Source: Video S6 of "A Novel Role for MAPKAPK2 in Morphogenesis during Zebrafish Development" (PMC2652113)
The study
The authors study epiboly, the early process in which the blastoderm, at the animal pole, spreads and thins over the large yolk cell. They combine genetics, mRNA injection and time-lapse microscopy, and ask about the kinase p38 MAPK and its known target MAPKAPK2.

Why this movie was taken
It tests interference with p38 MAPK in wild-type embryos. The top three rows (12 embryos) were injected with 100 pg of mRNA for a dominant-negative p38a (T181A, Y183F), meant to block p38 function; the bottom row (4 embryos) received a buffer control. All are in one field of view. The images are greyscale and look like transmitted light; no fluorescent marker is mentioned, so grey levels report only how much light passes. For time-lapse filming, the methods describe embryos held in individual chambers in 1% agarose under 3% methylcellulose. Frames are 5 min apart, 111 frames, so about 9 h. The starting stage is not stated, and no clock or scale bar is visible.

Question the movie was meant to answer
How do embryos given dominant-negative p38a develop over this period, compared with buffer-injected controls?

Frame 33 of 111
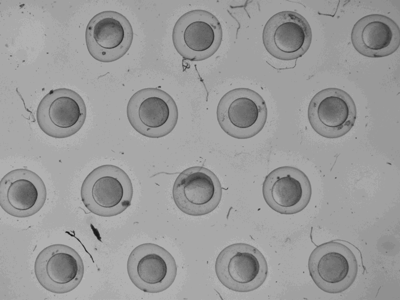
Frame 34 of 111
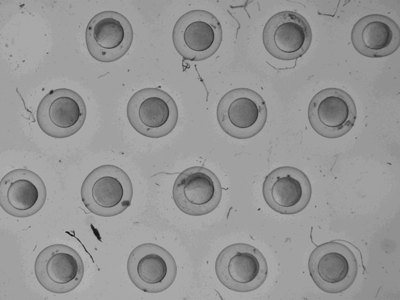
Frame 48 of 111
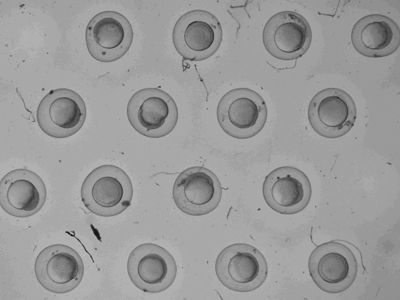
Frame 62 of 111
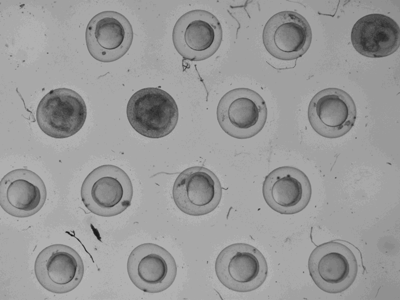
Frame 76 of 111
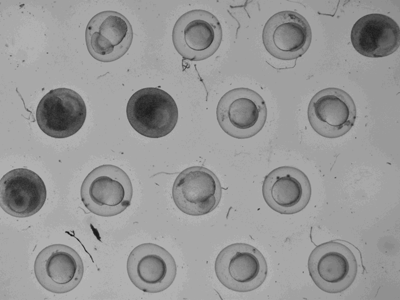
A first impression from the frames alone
Two-hour stall with a thick stepped cap, then near-instant collapse. Frames: by 38-41 the blastoderm is a dense cap standing out beyond the yolk outline with an angular step at its edge, and it looks almost unchanged through 62. By 63 the yolk is distorted with a protruding bulge, and by 67-70 it is leaking. Inference: this looks like a mechanical instability, with stored tension held until a threshold, rather than steady ring closure. A failure of deep cells to keep thinning could also explain the cap.

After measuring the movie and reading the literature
Dented embryo edge springs back, then yolk herniates
In one zebrafish embryo given dominant-negative p38, the outline of the cell cap stood still for about an hour; one edge then pinched inward for about half an hour and partly sprang back, and yolk bulged out at that spot within five minutes, a sequence seen clearly in only 2 of the 9 embryos that collapsed.

What cannot be settled comes first: this movie carries no measure of tension, myosin or calcium, so the proposed stored-tension threshold is untested. The striking order of events described below is clear in only 2 of 9 collapsing embryos.

During epiboly the cell cap should thin and slide over the yolk. The reader picked the first embryo of row 3, given dominant-negative p38a, and reported a thick stepped cap that stalls for two hours and collapses almost at once.

Part of this is real. The cap appears at frames 34-40 because the embryo rolls into side view. From frame 43 to 54, about an hour, its outline changes only 0.05-0.13 px per frame. The cap's deep-cell mass covers less than half the yolk. The control viewed closely keeps spreading and thinning. A second injected embryo, row 2 #4, also has a thick stepped cap.

The second hour is not quiet. At frames 55-57 the upper-right margin pinches inward by about 11% of the yolk radius. The dent holds to frame 60, partly relaxes at 61-62, and at frame 63 yolk bulges out there. Onset fits within 5 minutes; deformation to leakage takes about 35. Brightness steps do not coincide with these events.

I then viewed all nine collapses. Row 1 #4 shows the same dent, release and bulge. The other seven do not clearly show it: two narrow into a waist without release, others roll, pinch without release, or dent and bulge in different places. One bbp mutant in Video S1 dents on one side and recovers, but then pinches on both sides. Collapse occurs in 9 of 12 injected embryos and 0 of 4 controls.

Stillness itself proves nothing, since control outlines are as still. The automated dent score was unspecific.

The best explanation is the paper's: without p38-MAPKAPK2 activity the yolk margin over-contracts, giving reversible 'shimmying' and then rapid constriction (Figs 2 and 3). Fig. 7 shows only the late waist. In row 3 #1 steady ring closure is disfavoured because narrowing stopped and partly reversed; in row 2 #4 progressive closure fits better.

The paper does not describe a thick cap stalled before half coverage, or a dent that releases just before yolk escapes there. The closest look-alike elsewhere is rab5ab yolk depletion, with arrest near 40%, folding, constriction and bursting. This is a variant of a known phenotype, and two embryos cannot establish a new way of failing.

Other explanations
(a) Arrested spreading with closure continuing (mtx2-like): about 10% for row 3 #1. For: margin not advancing, cap thick; row 2 #4, also thick-capped, narrows progressively over f75-79, which fits this better. Against in row 3 #1: no waist narrowing f43-54, partial reversal f61-62.
(b) Failed deep-cell thinning alone: about 5%, likely a contributor. For: thick cap in 2 of 12. Against: does not predict a reversible notch; embryos with thinner caps also collapse.
(c) Reduced yolk membrane removal, as in rab5ab yolk morphants: about 5%. Closest outward look-alike; endocytosis looked normal in bbp (Fig. 3G-H), untested after DNp38a.
(d) Weak yolk membrane alone: about 3%; in bbp, hypertonic medium stops bursting but not constriction (Fig. 3K-L; text). Not tested in DNp38a.
(e) Rolling or optics: about 2% for the collapse; explains the cap's apparent arrival at f34-40.

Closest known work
PMC2652113 (source, opened) is nearest: same perturbation, shimmying, fast constriction, burst. Left as new: a thick cap under half coverage before collapse in row 3 #1, and dent release followed by a bulge at that site in 2 of 9.
PMC8585776 (opened at passages): high-dose rab5ab yolk morphants stay near 40% epiboly, blastoderm folds and retracts, yolk constricts ahead of the EVL, burst. Different gene, reduced E-YSL actomyosin.
PMC4632309 (opened at a passage, a review): nrz loss releases YSL calcium and detaches the embryonic cells; no dent-and-release in the passage seen.
PMC12912265 (opened at passages): Camsap2a mutants, delayed ring under less tension by laser cutting; the right assay, opposite effect.
mtx2 morphants: known only through the source paper.

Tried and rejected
Static outline as evidence of stored tension: rejected; controls and survivors are mostly 0.0-0.4 px per frame, like row 3 #1. Automated notch depth: not specific; controls and survivors reach -2.7 px, so only cases checked by eye count. Dent-release-bulge as the general mode of collapse: rejected at 2 of 9 after viewing all nine onsets. My first view that the thick stepped cap was unique to row 3 #1: withdrawn, row 2 #4 has one too. Dark-cap area as thickness: not comparable across the f57-58 brightness step.

